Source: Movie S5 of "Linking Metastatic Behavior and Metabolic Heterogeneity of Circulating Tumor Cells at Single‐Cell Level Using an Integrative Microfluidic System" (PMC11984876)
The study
The authors grow spheroids of HCT116 human colon cancer cells on a chip, release cells from them as models of circulating tumour cells (CTCs), place these on a layer of human endothelial cells (HUVEC), film them under flow, and measure metabolites in the same cells.

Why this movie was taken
It is part of the description of how individual CTCs behave under fluid shear. CTCs settle on the HUVEC layer for 30 min; a semi-open microfluidic chip is then lowered over a chosen cell to form a closed space, and ultrapure water is injected. Here the flow rate is 10 µL/min (calculated shear about 12.6-15.2 dyne/cm2), half that of the standard test. Single bright-field view; no fluorescence is shown. The printed label says playback is 3X speed. There is no clock or scale bar; HCT116 cells average about 12 µm across. The flow direction, the cell's spheroid layer and any drug treatment are not stated.

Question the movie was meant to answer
What happens to the position and shape of a single CTC on an endothelial layer during flow at this rate?

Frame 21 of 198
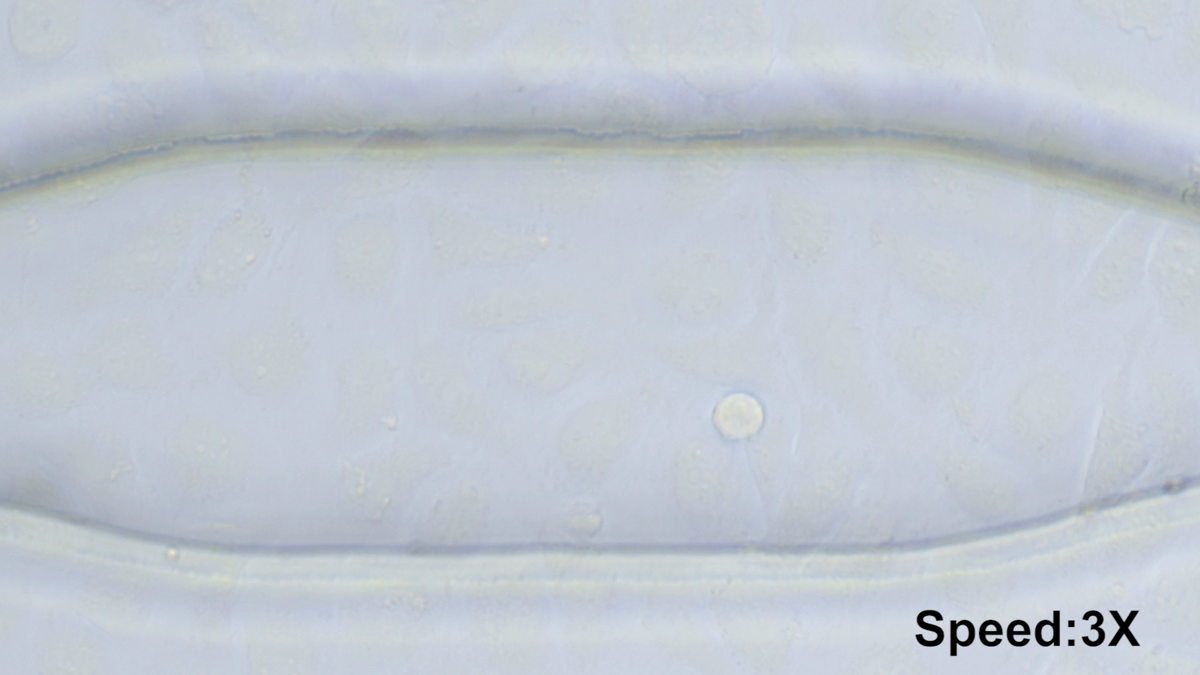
A single HCT116 tumour cell, standing in for a CTC, is resting on a HUVEC layer, and the experiment will test whether its 30-minute attachment holds against shear and what flow does to its shape. The endothelial cells form a thin, spread sheet, with only faint oval nuclei, granular cytoplasm and a few fine ridges, probably cell borders, giving contrast. The tumour cell is a smooth, refractile sphere with no visible protrusions, so it has not visibly flattened or spread; cortical actomyosin tension probably keeps it round. In other systems, tumour cells are first held on endothelium by selectin-ligand bonds and CD44, then more firmly by integrins; none of these is labelled here, so the strength of the hold is unknown. A round cell with a small contact area stands up into the stream and loads its few bonds heavily, so it could detach, roll or stay anchored.

The chip walls already enclose the cell, but one frame cannot show whether flow has begun. The injected fluid is ultrapure water, so two stresses will act together: drag on the adhesions, and osmotic water entry, which could swell or lyse both cell types. The round outline shows no sign yet of shear deformation or blebbing.

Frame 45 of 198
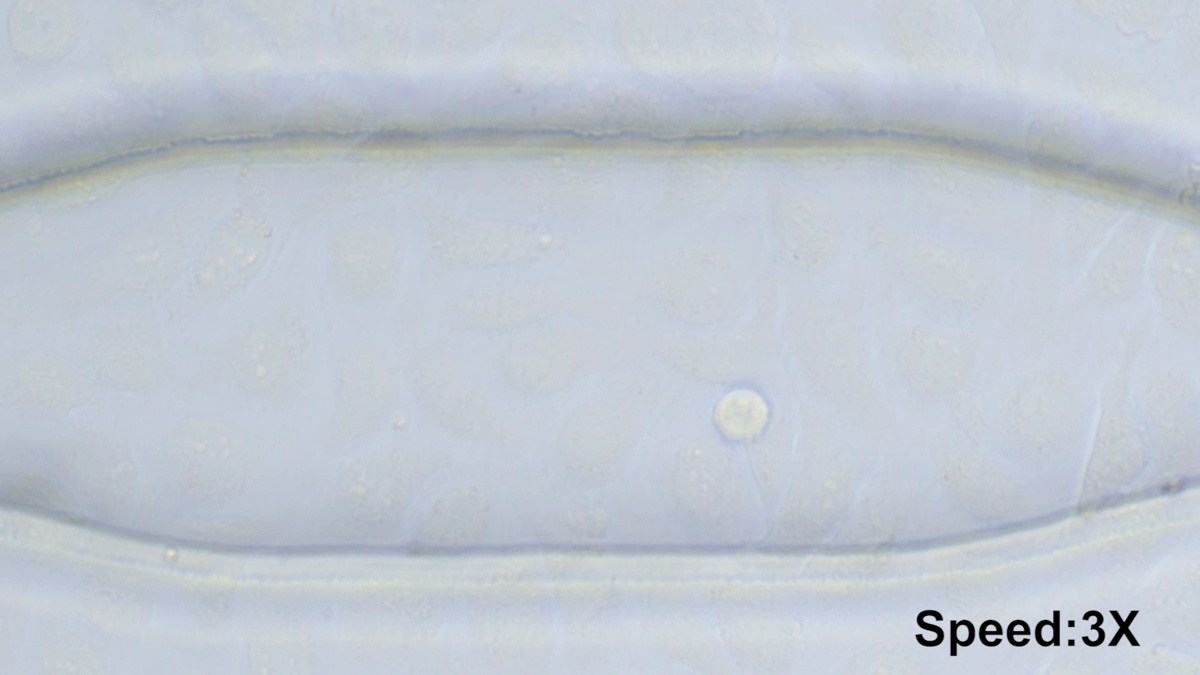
The tumour cell holds its place on the endothelium, but it appears to be taking up water. Its outline grows gradually to roughly a tenth wider while staying circular, and a faint internal structure, perhaps the nucleus, becomes visible. If it stayed spherical, that would be about a third more volume. Osmotic influx from the injected ultrapure water is the likeliest cause; membrane folds could unfold to supply the extra surface. Slight flattening or a focus change could also widen the outline.

The cell's centre moves by less than a micrometre, much less than its own width, so it has neither detached nor visibly rolled. A small particle on the layer shifts a little further in the same direction, which hints that flow has begun but does not prove it. The lack of elongation suggests that cortical tension still resists the drag.

The endothelial nuclei and granules stand out more, perhaps because those cells are swelling too, although water replacing medium would also change contrast. The sheet remains in place.

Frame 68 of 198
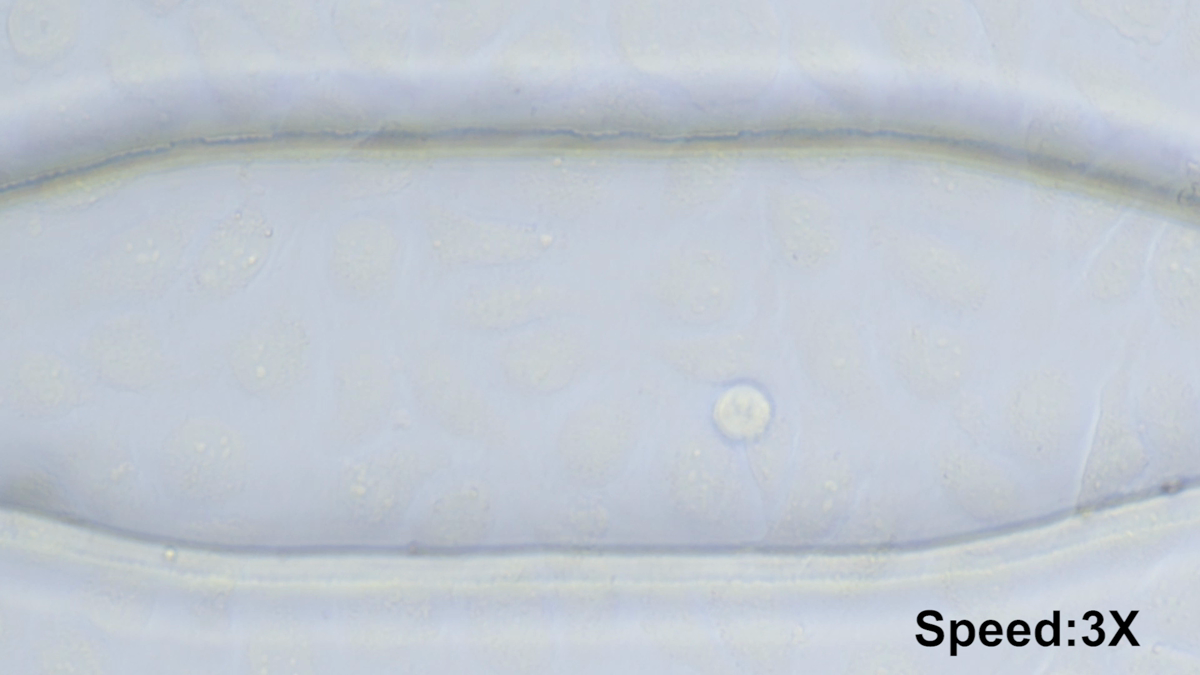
The tumour cell still keeps its hold on the endothelium, and its swelling continues more slowly. Its outline widens by perhaps another 5% and stays circular, while its centre drifts by well under a micrometre. That drift is too small to count as rolling and could reflect the cell rocking on its contact or the uneven widening of its edge. Continued water entry remains the likeliest cause. The slower rise could mean that osmotic influx is easing as the cytoplasm dilutes, or that the membrane reserve is tightening, but a change of focus could also contribute. The cell's interior looks more mottled, as expected if its contents are diluting, yet it shows no bleb, tear or loss of refractility, so there is no sign of lysis.

The endothelial sheet stays in place, with granules slightly crisper around the nuclei. The small particle noted earlier fades almost where it lay rather than being swept away, so it is weak evidence for flow; it may have swollen, dispersed or left focus.

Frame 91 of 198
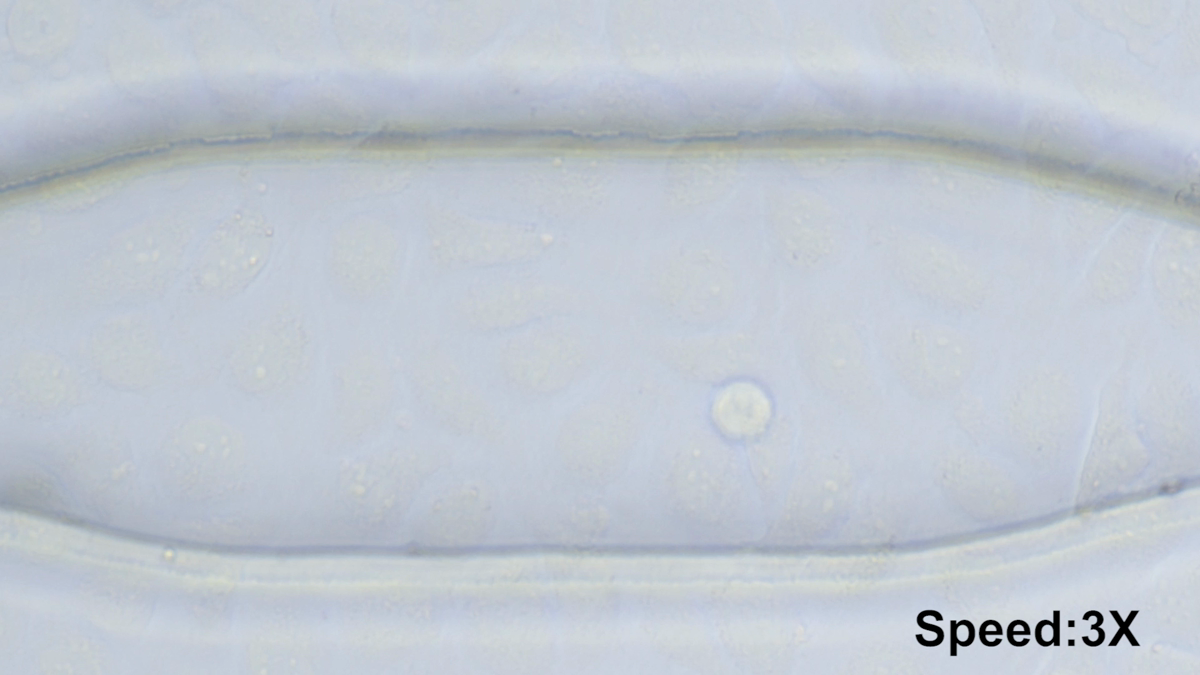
The tumour cell remains anchored to the endothelium and keeps swelling. Its outline widens by about another 4-5%, almost as much as over the previous interval, and stays nearly circular. If it is still a sphere, it now holds about 1.7 times its starting volume. Its centre moves another half to two-thirds of a micrometre over a layer that stays still, continuing the earlier drift across the chamber. The edge nearest the chamber wall advances less than the opposite edge, so uneven swelling around a held contact could explain part of this better than rolling. Whatever drag acts on the cell has not broken its adhesions or stretched it downstream.

Steady growth is what pure water predicts: with no outside solute to balance it, an intact cell should swell until it leaks or bursts. In CHO cells, distilled water more than tripled the mean volume within two minutes, and some cells then ruptured slowly (PMC7750460). The slower rise here probably means that some medium remains around the cell, or that membrane reserve is being drawn out gradually. The cell's bright, sharply bounded body argues against gross rupture, but cannot exclude small leaks.

The endothelial sheet also holds, with nuclei and granules slightly clearer, which fits mild swelling or gradual fluid exchange. No border visibly opens or retracts.

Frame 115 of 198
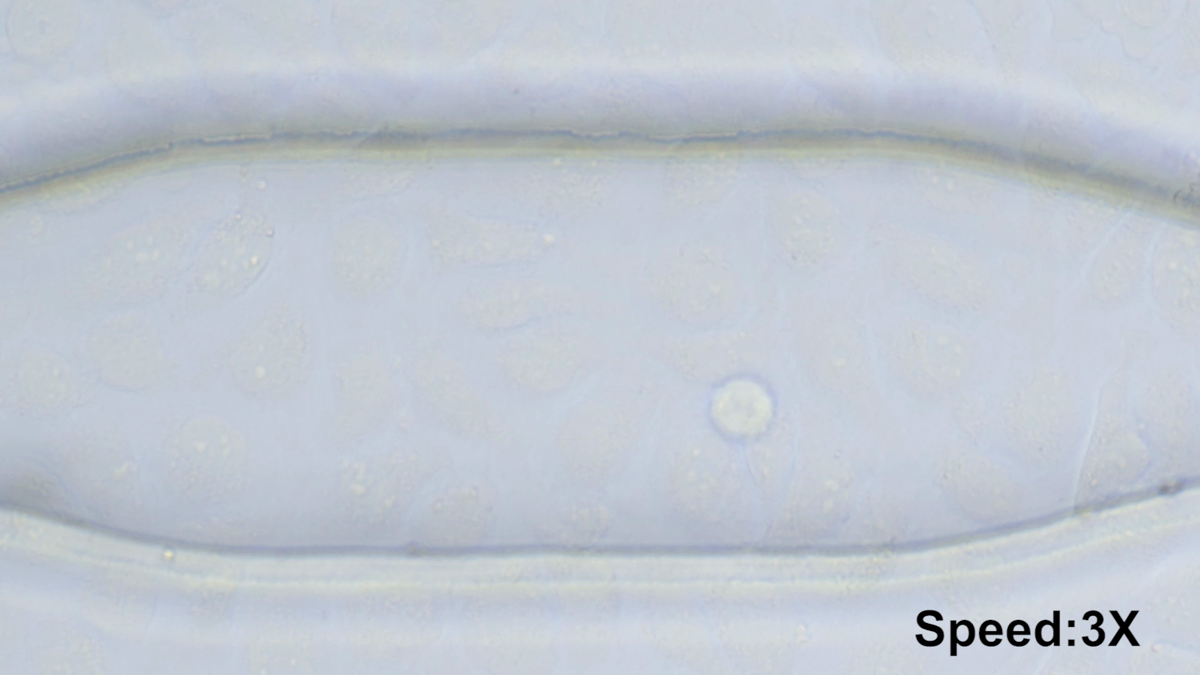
The tumour cell stays anchored and round and is still taking up water slowly. Its outline widens by about 4%, which for a sphere is roughly an eighth more volume and brings it to nearly twice its starting volume. Its centre moves by only about 0.3 µm relative to the endothelium. The lasting hold suggests that its adhesions carry whatever drag is present without visible slipping, although nothing in the field confirms the flow directly.

The cell's interior loses some of its coarse mottling and looks more even, while its rim loses contrast a little. Dilution and dispersal of the cytoplasm by the incoming water could do this, as could a slight change of focus. No bleb, collapse or sudden fading appears, so the membrane has probably not ruptured grossly, though small leaks remain possible.

The endothelial cells keep their positions, with no gap opening beneath or beside the tumour cell. Their nuclei and granules change only subtly in contrast, too little to show further swelling.

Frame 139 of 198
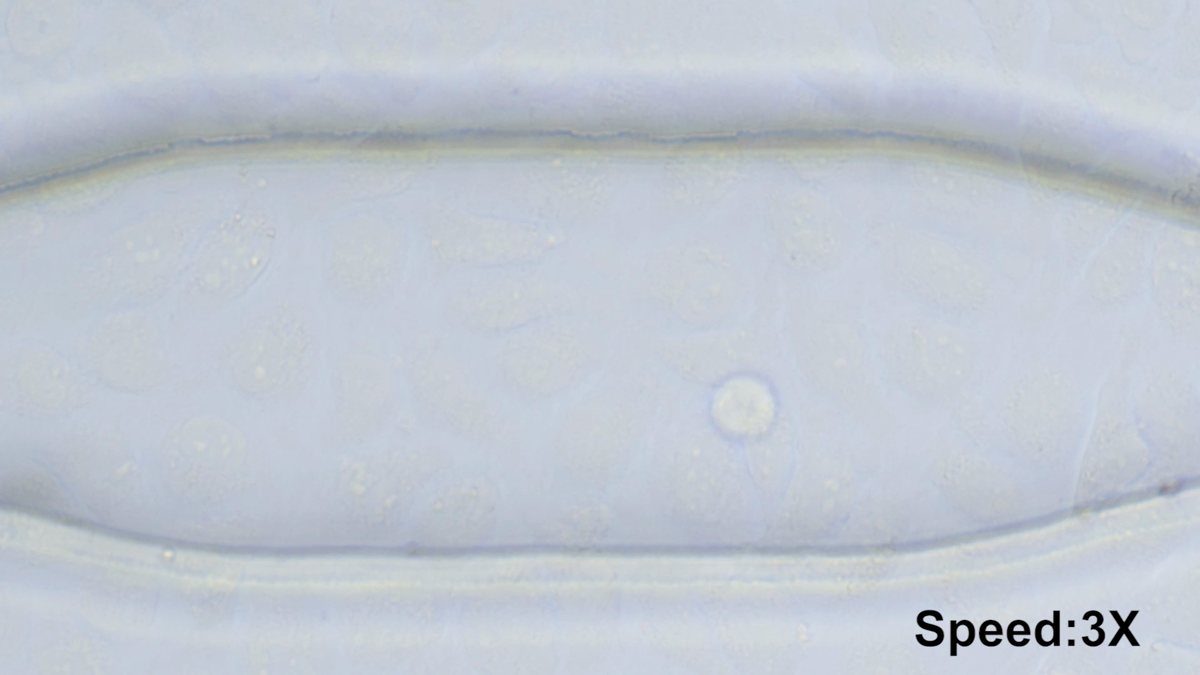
The tumour cell keeps its grip on the endothelium and goes on swelling slowly. Its outline widens by about 3%, small in one step but in line with an unbroken rise since the first frames, and a sphere of this size would hold about twice its starting volume. Its centre shifts by about 0.7 µm, now partly along the chamber as well as across it, while the endothelial layer stays still. It has not visibly rolled or stretched into a teardrop.

The cell's dark rim is a little softer, while the edge stays continuous. The rim has been losing contrast gradually since early in the film, without a sudden focus step, so a falling refractive index is a plausible cause, as water dilutes the cytoplasm or small solutes leak out through a strained membrane. A slow focus drift could add to it. Sudden lysis would probably collapse the contrast abruptly, and that does not happen here.

The endothelial cells also hold their places. Several of their granules look fainter while the oval nuclei remain visible, which could reflect mild dilution of these cells too, but the change is too small to separate from focus. No gap opens in the sheet around the tumour cell, so its foothold appears intact.

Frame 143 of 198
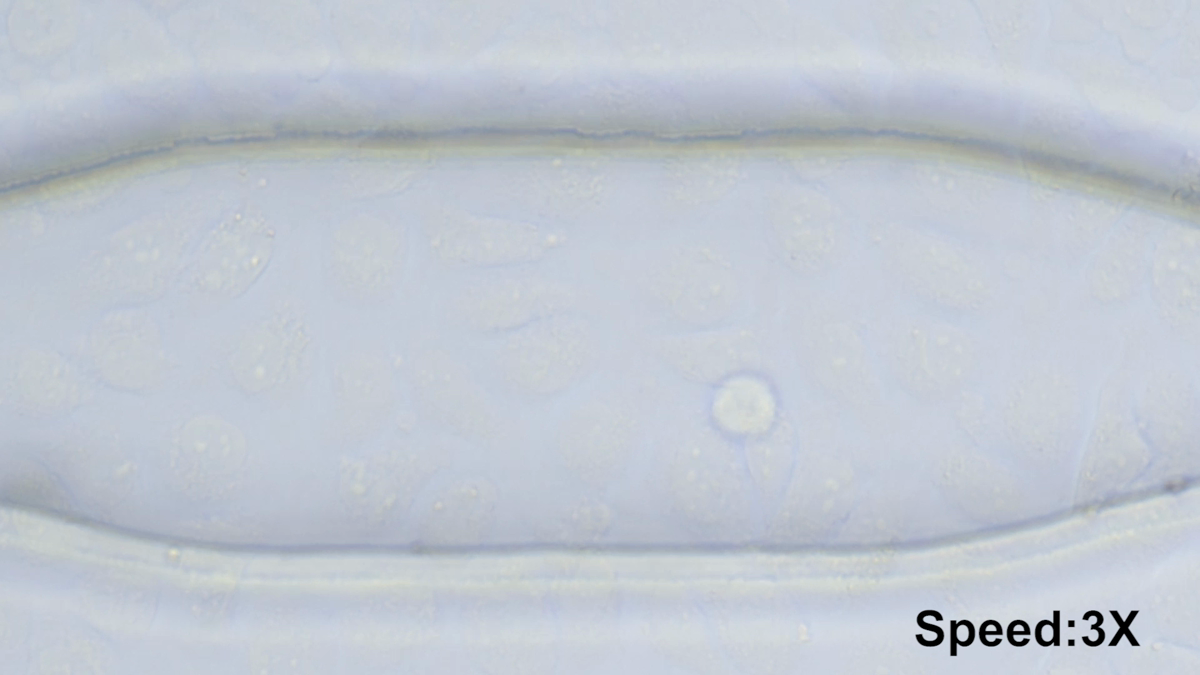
The tumour cell shows no clear biological response over this short interval. It stays anchored and round, its width is unchanged within error, and its centre moves by about 0.2 µm. Its adhesions and cortex still hold against whatever drag is present, with no stretching, blebbing or sign of lysis.

The endothelial margins and granules become slightly crisper in two small steps, beyond the chip walls as well as inside, so a change in focal plane is much likelier than swelling, which should build up gradually and mainly inside the chamber. At the same time the chip begins to slide by about a micrometre along the chamber, while the endothelial cells beneath stay still. Refocusing or handling could do both, as could flexing under injection pressure.

From here on, changes in contrast say little about how diluted either cell type is. The endothelial nuclei keep their places, so the layer beneath the tumour cell appears intact.

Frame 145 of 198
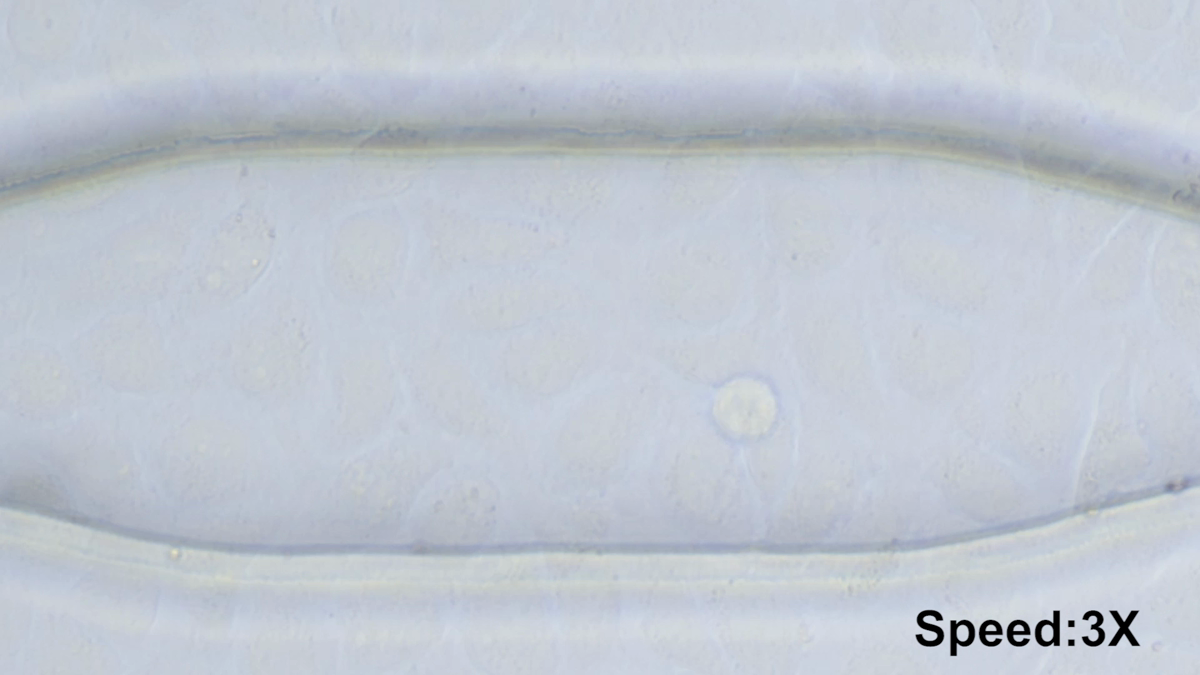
The tumour cell and the endothelium show no real response here. The tumour cell stays anchored and round, with its centre in place and its width unchanged within error, so its adhesions and cortex still bear whatever drag is present.

The endothelial cells change appearance in a single step: granules fade or turn from bright to dark, and borders become bright lines, even outside the chip walls. That is another focus shift, not a contraction or swelling response.

The new plane does show the layer's organisation better. The endothelial borders form a partial network around the nuclei, with no obvious gap, which fits a largely continuous sheet. Fine lines meet the tumour cell's edge, so it probably sits at or near an endothelial junction. In other systems tumour cells often attach at junctions, where adhesion molecules and exposed matrix can strengthen their hold, but one cell cannot show a preference, and some lines could be folds or thin cell processes.

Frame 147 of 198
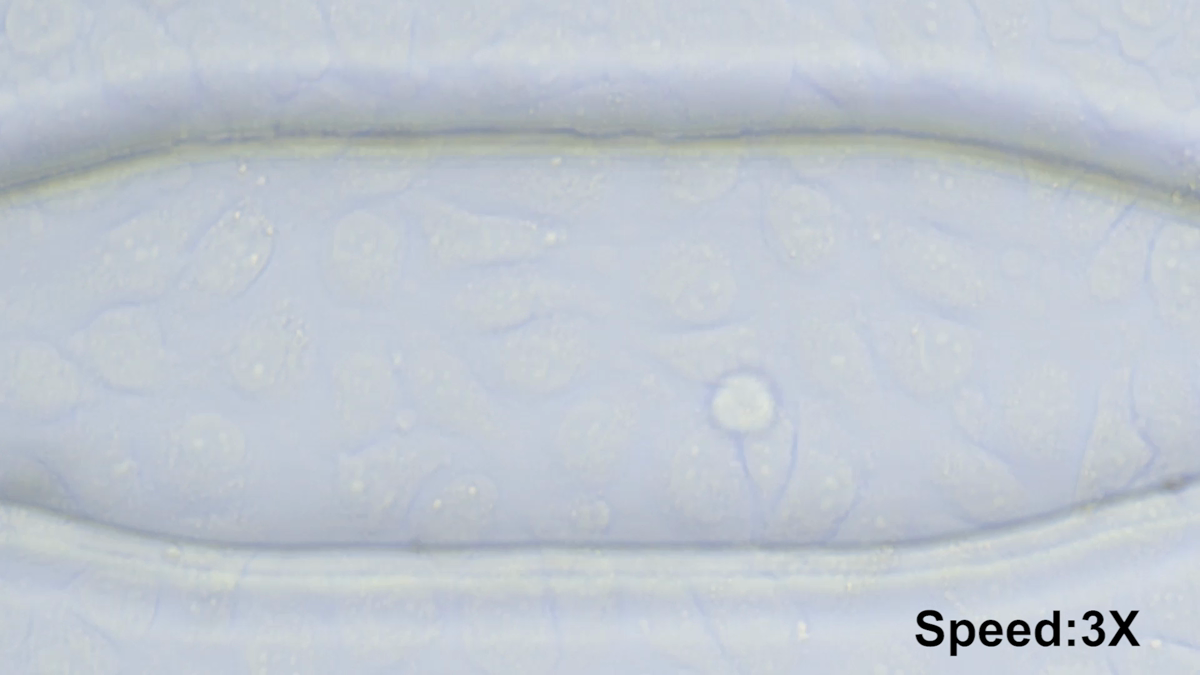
The tumour cell and the endothelium again show no real response. The tumour cell remains round and attached, and its slight shift is shared by the neighbouring endothelial cells and the chip walls. It has therefore not slid or rolled over the layer, and its adhesions still hold against whatever drag is present.

Borders and granules reverse contrast together in one step, inside and outside the chamber, so this is another refocus rather than sudden swelling or retraction. The tumour cell's brighter centre and darker rim change with it and say nothing about its water content.

This plane shows the endothelial cells more clearly: oval nuclear regions contain small bright spots, some probably nucleoli, and remain in place without blebbing. One fine line runs out from beneath the tumour cell and a second passes close beside it; the two converge away from the cell and enclose a narrow wedge that holds a few granules. They are probably endothelial margins, which supports the earlier idea that the tumour cell sits at or near a junction, although they could also be membrane folds or thin processes.

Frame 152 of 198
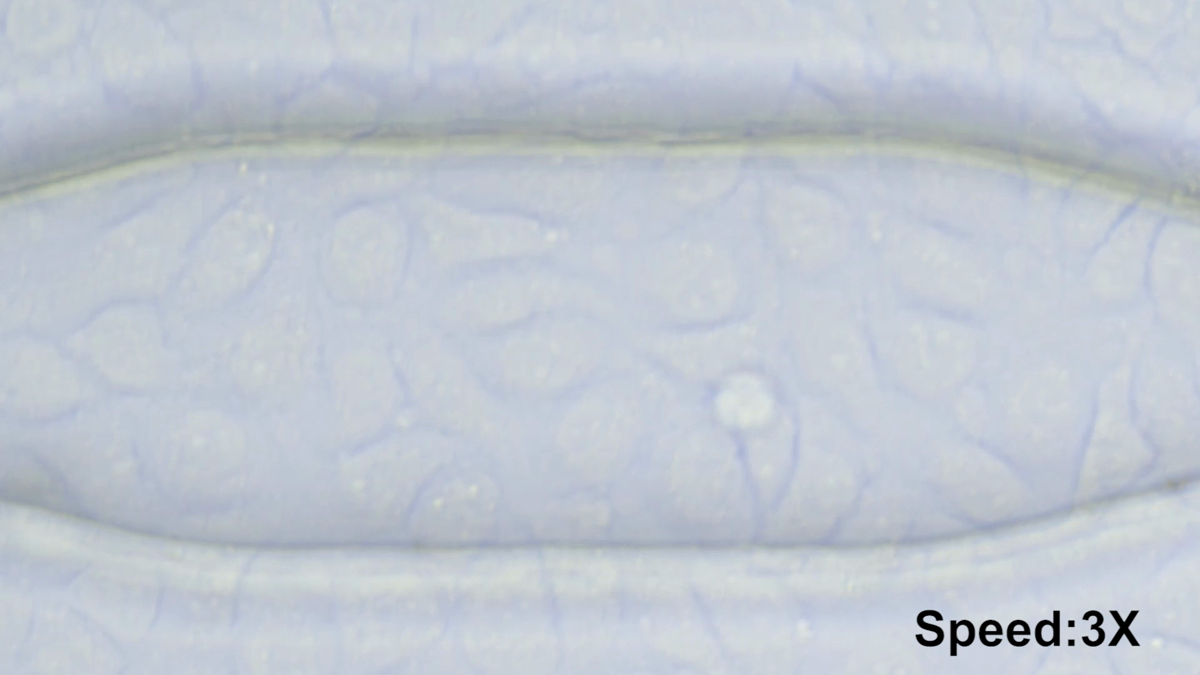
The tumour cell still shows no response to flow: it stays anchored beside the same endothelial cells, with its centre in place and no stretching or blebbing. Its bright disc looks slightly narrower and its dark rim softer, but this comes with a gradual focus change that also alters the endothelium outside the chamber, so it is not evidence of shrinkage or leakage.

The endothelial cells' margins stand out as darker lines while their granules fade. These margins were already faintly present, so the cells have not contracted or pulled apart. The sheet looks largely continuous, with polygonal to elongated cells around oval nuclei, although bright field cannot show whether the junctions are sealed.

Besides the two converging lines below and beside the tumour cell, another line meets its opposite side. This strengthens the idea that it sits where several endothelial cells meet, though folds or thin processes remain possible. Its hold persists, but whether the site contributes is unknown.

